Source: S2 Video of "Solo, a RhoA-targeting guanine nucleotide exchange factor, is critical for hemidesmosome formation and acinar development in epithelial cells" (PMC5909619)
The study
The authors examine Solo (ARHGEF40), a guanine nucleotide exchange factor that targets RhoA, in MCF10A human mammary epithelial cells, asking about its role in hemidesmosomes (adhesions linking epithelial cells to the matrix), acinus growth and mechanical force.

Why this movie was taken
It is part of a wrinkle assay. Cells sit on a soft silicone substrate thinly coated with Matrigel; traction forces exerted by the cells wrinkle the substrate, and wrinkles are visible in phase contrast. Cells were transfected with YFP-tagged Solo and cultured for 24 h; a companion movie shows YFP alone. Layout: top left, YFP-Solo fluorescence (grey); top right, phase contrast; bottom left, merge with YFP-Solo in green; bottom right, blank except for the scale bar. Red arrowheads on the first frame are positions marked by the authors. Widefield epifluorescence, 40x objective, one frame every 5 min, printed clock 0 to 150 min, played at 4 frames/s. Scale bar 20 µm.

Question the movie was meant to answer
How is YFP-Solo distributed in the cell relative to the substrate wrinkles, and how do the two compare over time?

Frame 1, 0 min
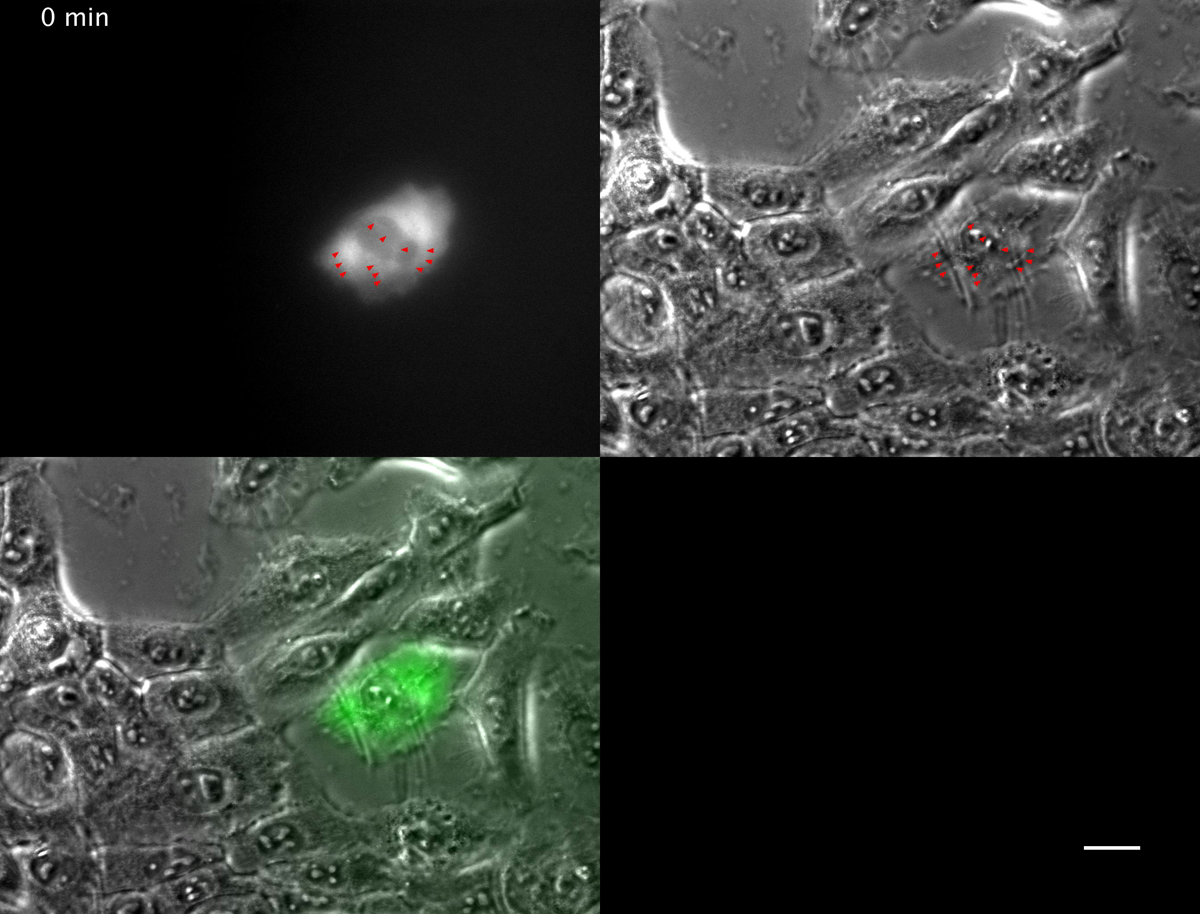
The mammary epithelial sheet is pulling on its soft bed, and one YFP-Solo-expressing cell sits at its gappy edge. In such cells, RhoA-GTP acts through ROCK and formins to drive myosin II contraction and actin bundling. Integrin adhesions pass that tension to the matrix, while hemidesmosomes tie keratin filaments to laminin, which Matrigel supplies. Solo loads RhoA with GTP, and its binding to keratin-8/18 is needed for RhoA activation by tensile force in other work (PMC11521908), so it could act where keratin, adhesion and contractility meet. The movie asks whether Solo concentrates where the substrate is being deformed, and whether the two change together.

The cell is already under tension: a pair of fine folds runs beneath one side of it, and a second bundle runs from its gap-facing half across a smooth area, either bare substrate or a thin lamella, to the cell below. On such substrates wrinkles lie mostly perpendicular to the main traction (PMC9010416), so the pull probably acts across these folds. YFP-Solo fills the cytoplasm, is weaker over the nucleus, and is brightest in two patches at the cell's ends, though widefield signal also rises with cell thickness. The authors' arrowheads mark rows near the wrinkles, but I cannot separate streaks of Solo there from the haze. The bright bands beside tall neighbours are probably phase halos, not folds.

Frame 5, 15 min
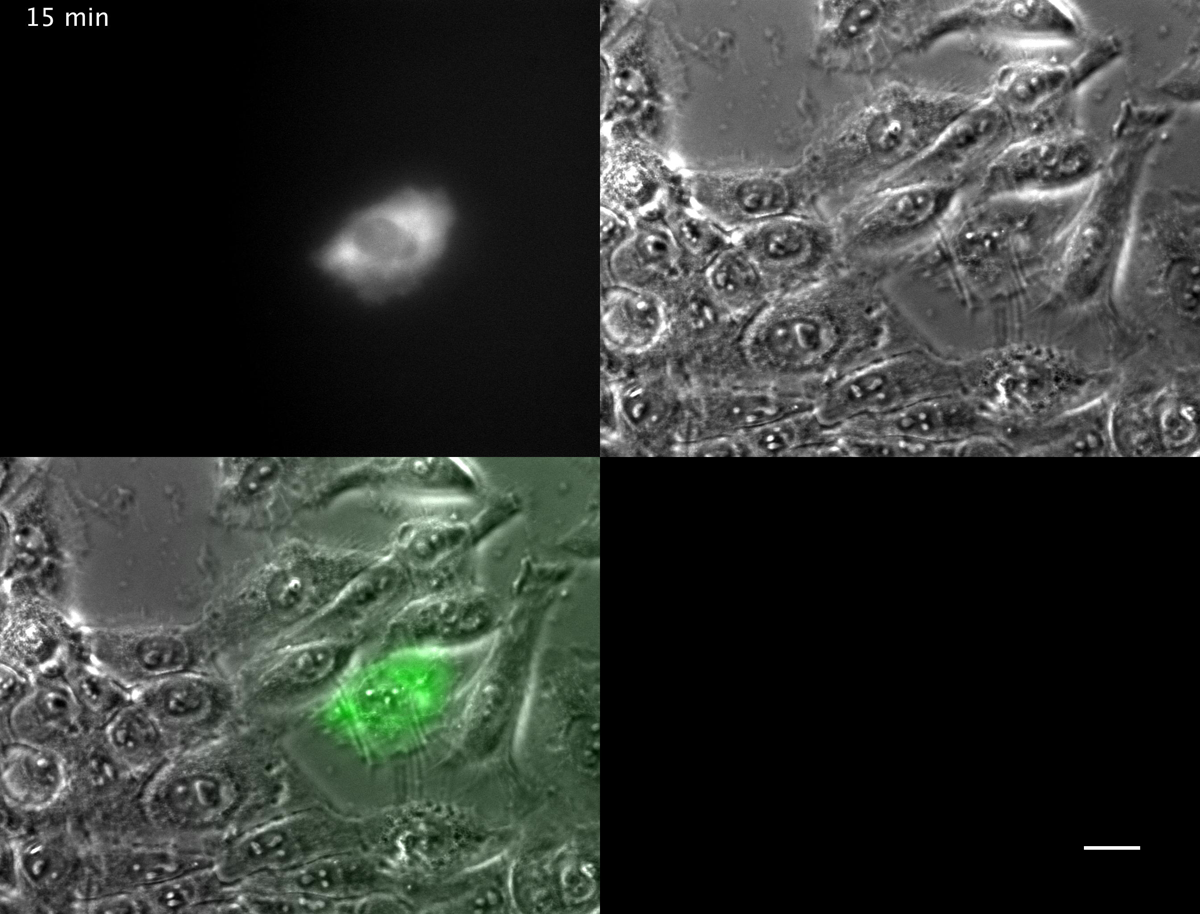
The YFP-Solo cell holds a steady pull while its neighbours remodel. The fine wrinkles beneath and below it keep nearly the same position and direction. Because silicone is elastic, they should flatten if traction stopped, so contraction is being sustained, probably by continuous RhoA–ROCK activation of myosin II on adhesions that stay put.

YFP-Solo also keeps its pattern: bright patches at both ends of the cell, a dimmer nucleus, and no sign of redistribution. Stable Solo with stable wrinkles fits Solo maintaining tension, but nothing has varied enough to test whether they are linked, and Solo alignment with individual folds remains unresolved in the haze.

The unlabelled neighbour on the gap side, by contrast, elongates and pushes a ruffled leading end roughly 15 µm further into open space. The broad bright band beside it tilts with its long axis, as a phase halo along a tall edge would, so it does not report traction. This cell is therefore a contrast in motility, not in force: it shows that the Solo cell stays quiet beside an active neighbour.

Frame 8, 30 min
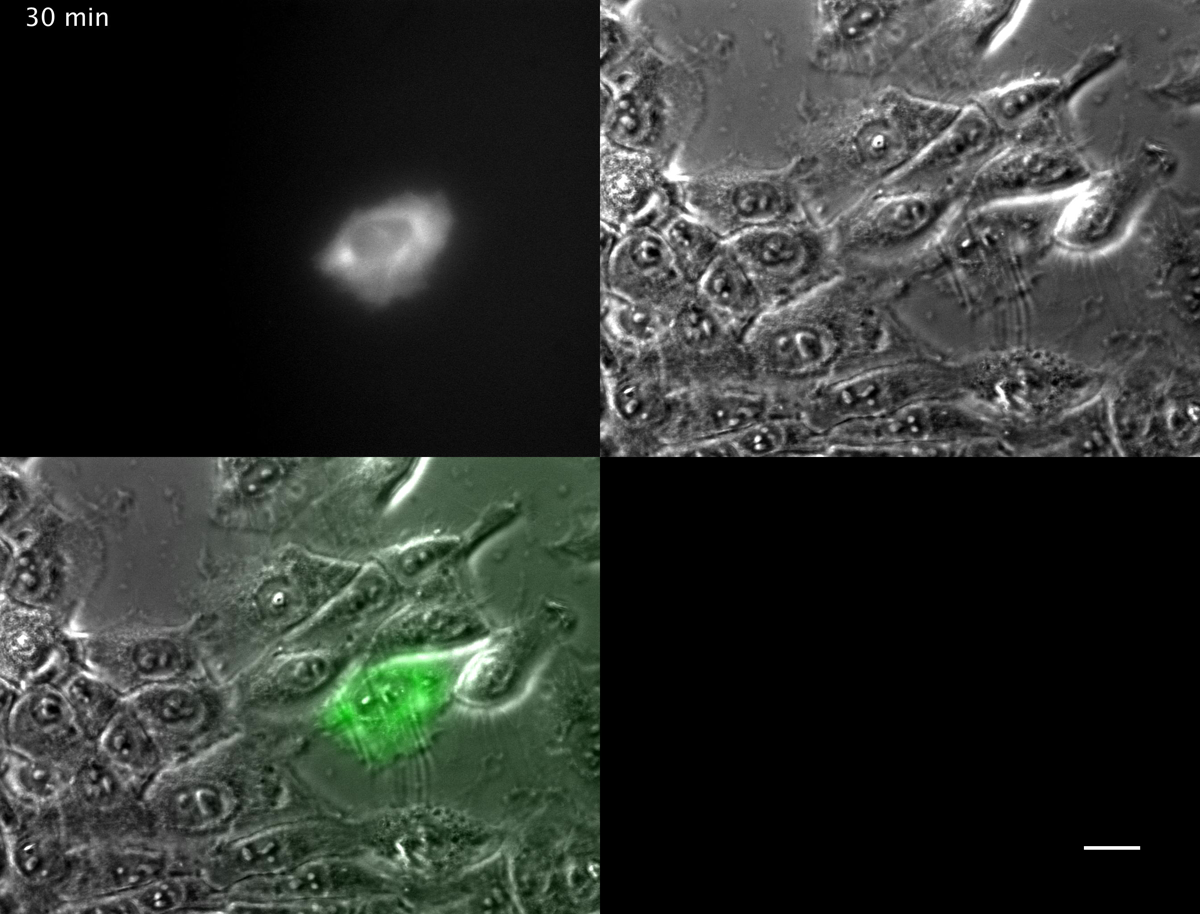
The unlabelled neighbour on the gap side releases its rear and contracts toward its other end. Its long tail pulls in first, by 20 min, and its spread front narrows; by 30 min the body is short, thick and bright-edged, with fine strands probably left as retraction fibres where adhesions held. It then extends a small new protrusion into the gap. Myosin II shortening the rear faster than its adhesions can hold would explain this, though weakened adhesion alone could let a tensed tail recoil.

The YFP-Solo cell stays put despite this upheaval next door. Its fine wrinkles persist, and by 30 min a short extra fold shows near its upper margin, so its grip is sustained and may be growing locally. Its lower margin advances by only 2–3 µm. Solo remains cytoplasmic around a dimmer nucleus, still brightest at the cell's two ends. The streaks along folds in the merge come from the phase-contrast image added to it; the fluorescence alone shows no matching streaks, so a link at the scale of single folds remains untested.

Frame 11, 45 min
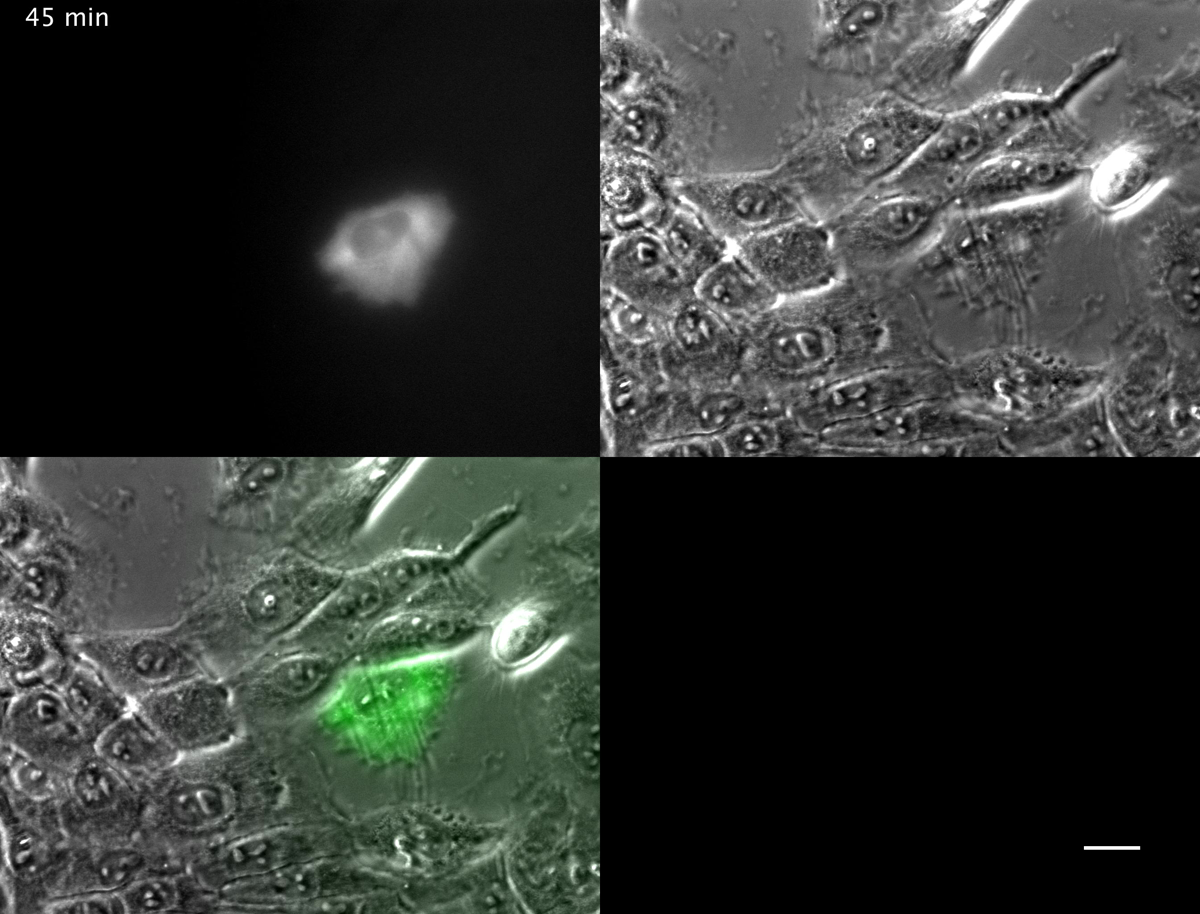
The gap-side neighbour carries its contraction through to near-complete rounding. It draws in its new protrusion by 35 min, then becomes a compact, bright body that shifts away from the YFP-Solo cell, trailing fine strands. Cortical actomyosin tension combined with loss of adhesion would produce this; it may be mitotic rounding, but its chromosomes are not resolved, so detachment or retraction is also possible.

A cell inside the sheet is probably entering mitosis. Its nuclear outline and nucleoli fade into granular cytoplasm by 45 min while its borders sharpen, as expected of nuclear envelope breakdown and cortical stiffening.

The YFP-Solo cell keeps its wrinkles even as its neighbour withdraws, so the pull does not depend strongly on that contact. The short fold near its upper margin stays, and faint folds appear below the nucleus by 45 min. YFP-Solo begins to even out: the bright patches at the two ends of the cell dim by about a tenth, while signal in the lower cytoplasm holds. A thinning cell end or real movement of Solo could both do this. No Solo streaks over the folds are resolved in fluorescence alone.

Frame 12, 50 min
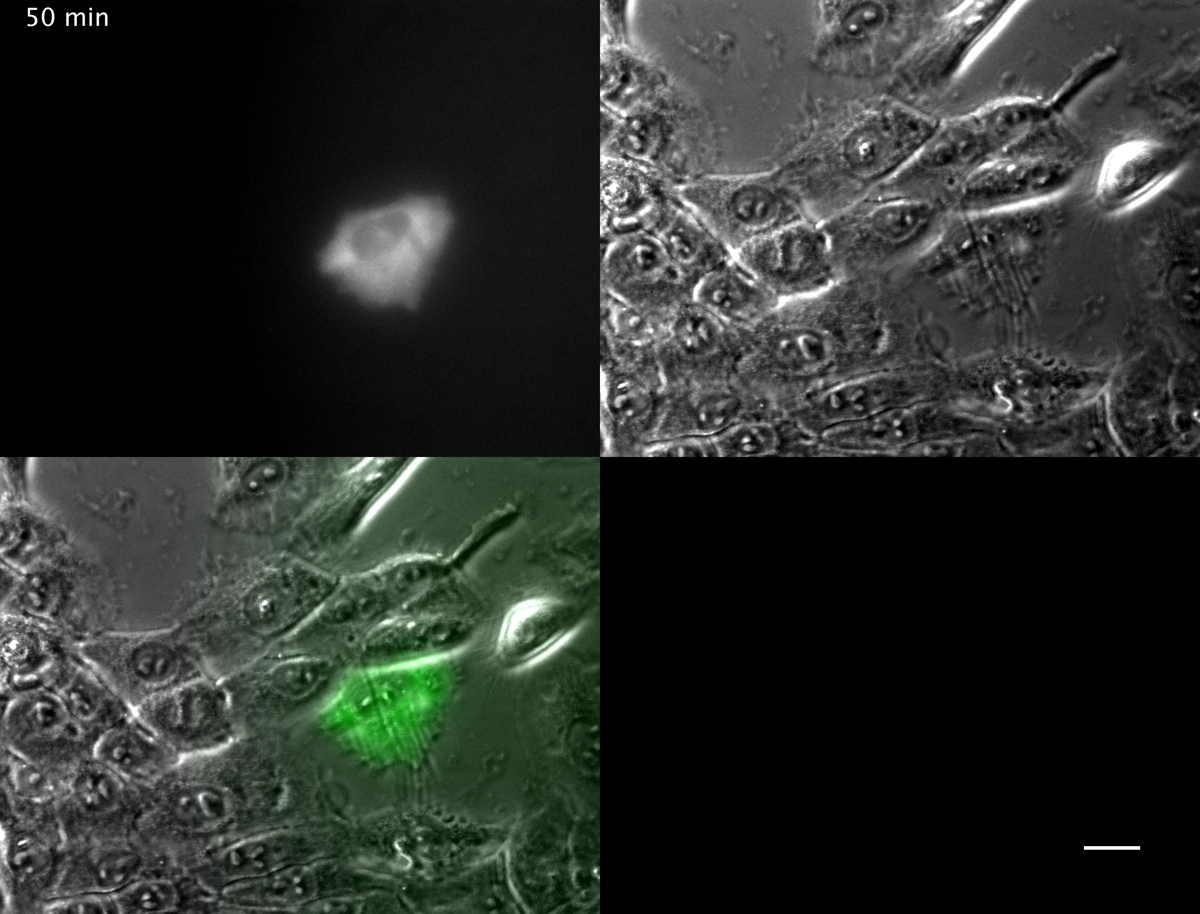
The YFP-Solo cell appears to be pulling harder: its parallel wrinkles sharpen, and the short fold near its upper margin now joins the folds below into one line running through the nuclear region. Deeper, longer folds mean more compression of the silicone, probably from increased actomyosin contraction, although a slight focus shift could add some crispness. YFP-Solo does not brighten or shift visibly in this step, so any increase in traction needs no large change in Solo amount. Streaks in the merge follow the sharper folds only because phase contrast is part of that image; fluorescence alone does not resolve them.

The gap-side neighbour loses its thin link to the sheet and re-elongates away from it, leaving fine strands at its rear. A cell balling up for mitosis and one in a retraction-and-migration cycle could both look like this for a frame, so neither is excluded. Release of that link may also have altered local tension, but this is a guess.

The cell inside the sheet now has a band-like structure across its middle, supporting mitosis with chromosomes probably aligned on a metaphase plate.

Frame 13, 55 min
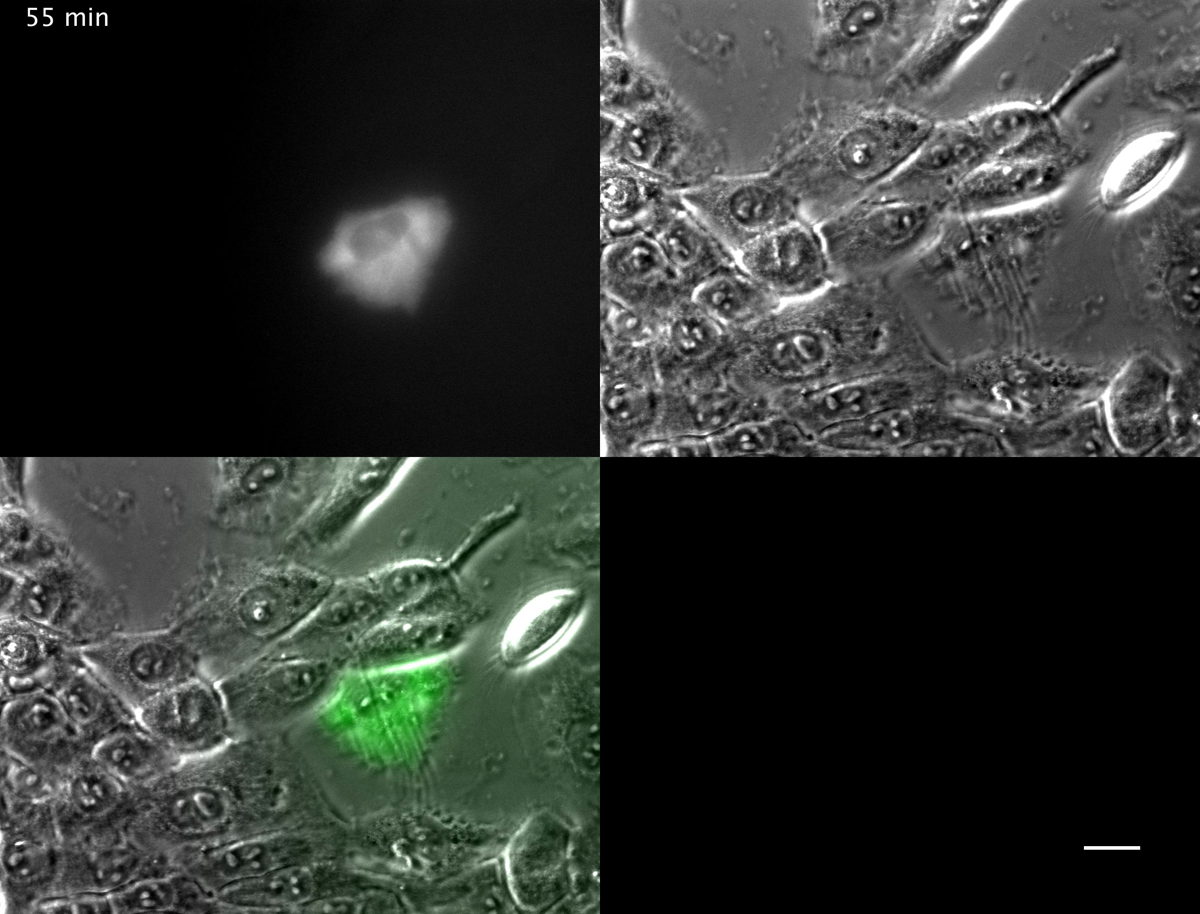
The YFP-Solo cell keeps up the stronger pull. Its parallel wrinkles remain sharp, and several now stand out as separate folds under its gap-facing half, still reaching toward the cell below. Their contrast is about 15% higher than at 45–50 min relative to texture elsewhere in the sheet, so focus alone does not explain it and the rise in contraction is credible. YFP-Solo keeps its level and its cytoplasmic pattern, so tension could change through local Solo activity or downstream myosin II without bulk redistribution.

The gap-side neighbour gives up its extension and draws into a thick, smooth-edged spindle with fine strands at its rear. Mitotic rounding and simple retraction both remain open.

Within the sheet, the dividing cell keeps its central bands at the same spacing as five minutes before. Sister chromosome sets in anaphase would be moving apart, so this is probably still a metaphase plate. Beside the gap, a cell of the lower sheet abruptly rounds up: its border sharpens and no clear nucleus is visible, consistent with mitotic entry but also with simple contraction.

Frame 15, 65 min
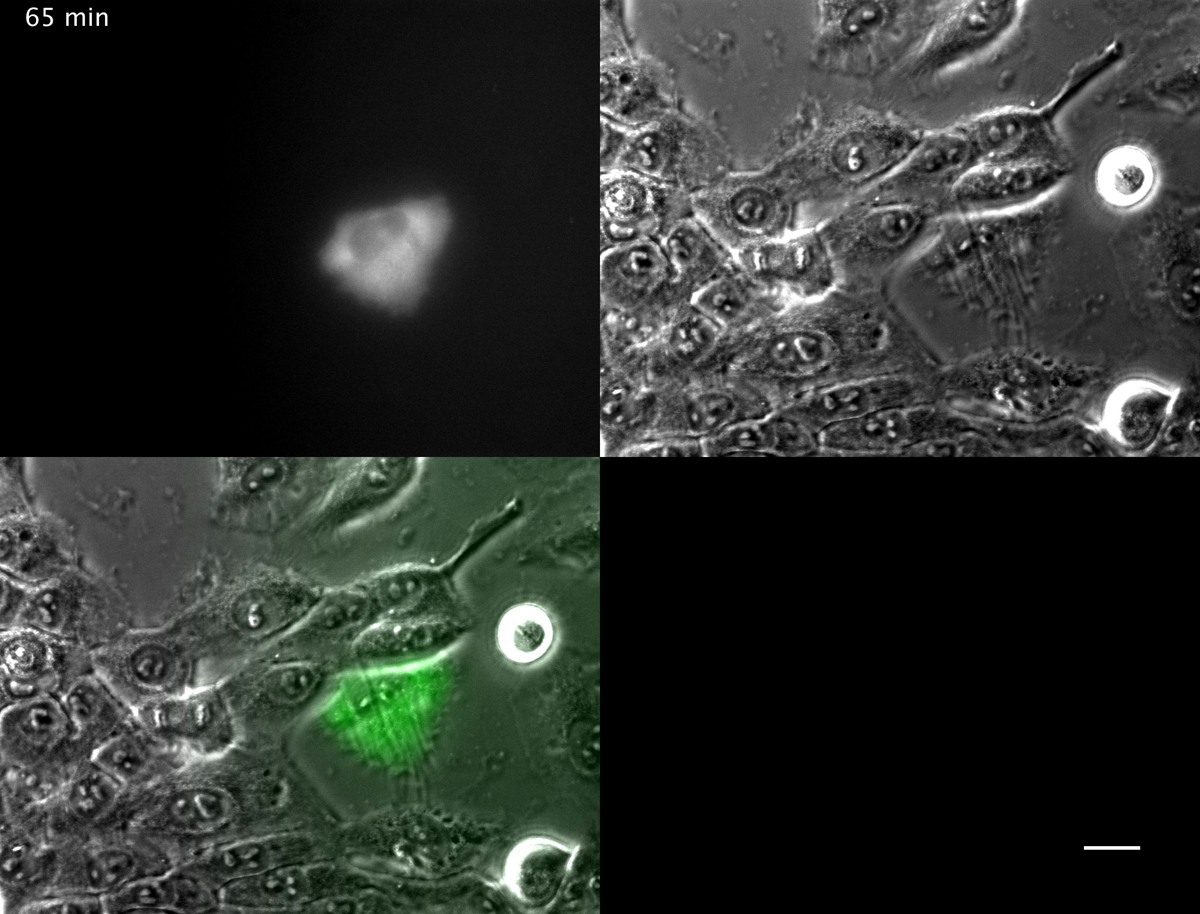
The dividing cell in the sheet enters anaphase and pulls its sister chromosome sets apart. The bands are still close together at 60 min but about 15 µm apart by 65 min, probably moved by shortening kinetochore fibres and then spindle elongation. I see no definite cleavage furrow yet.

The YFP-Solo cell keeps its grip beside these shape changes. Its parallel wrinkles hold their direction and still reach toward the cell below, though they look slightly softer by 65 min. Contraction may have eased a little, or focus may have shifted. YFP-Solo stays cytoplasmic and dimmer over the nucleus, with only a slight rounding of its lower tip, so Solo and wrinkles still coexist without a clear coupled change.

The gap-side neighbour shortens from spindle to sphere, and the lower-sheet cell rounds further while a pointed corner remains. Cortical tension with adhesion loss fits both, but without resolved chromosomes neither is proven mitotic.

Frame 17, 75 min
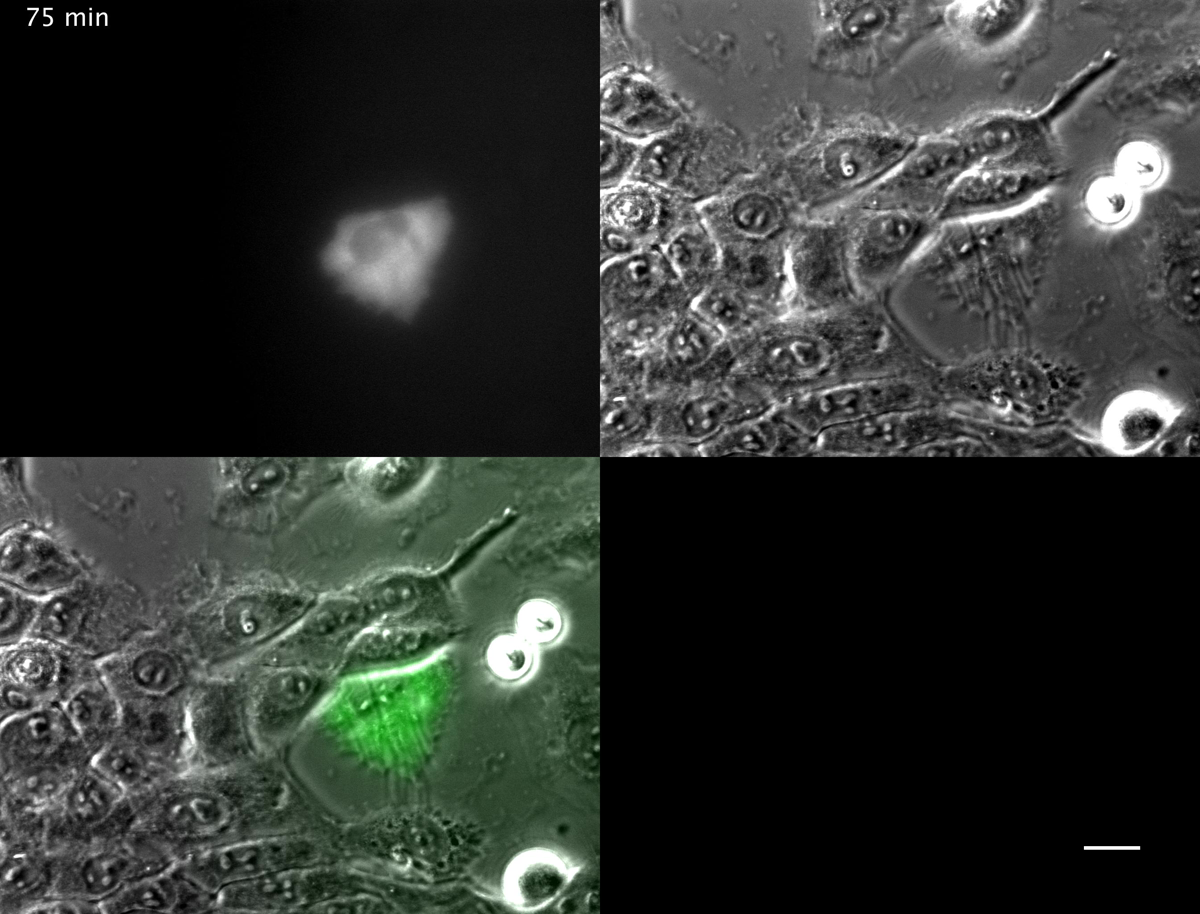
Two cells complete division while the YFP-Solo cell keeps its grip. The gap-side neighbour, still a single sphere at 70 min, is two smaller touching spheres by 75 min, each with compact dense material that is probably chromatin, so its rounding was mitotic. In the sheet, the anaphase cell splits between its chromosome sets by 70 min, leaving a bright cleft that narrows as the daughters flatten. In other animal cells, Ect2-activated RhoA drives the furrow's actomyosin ring. These cells lack detectable YFP-Solo.

The lower-sheet cell draws in much of its pointed corner, and a cell across the upper gap rounds by 75 min; mitosis is likely but unproven for either.

The YFP-Solo cell's folds keep their direction and look crisp again, so the softening at 65 min was probably minor or focal. Its lower tip extends about 2 µm along the folds and contains YFP-Solo. The distribution of Solo has by now changed: the patch at the end away from the gap has faded from about 1.7 times the cell average at the start to about 1.4 times, and the cytoplasm below the nucleus is catching up. This slow evening-out does not follow the folds' rise and partial fall, and no enrichment on individual wrinkles is resolved.

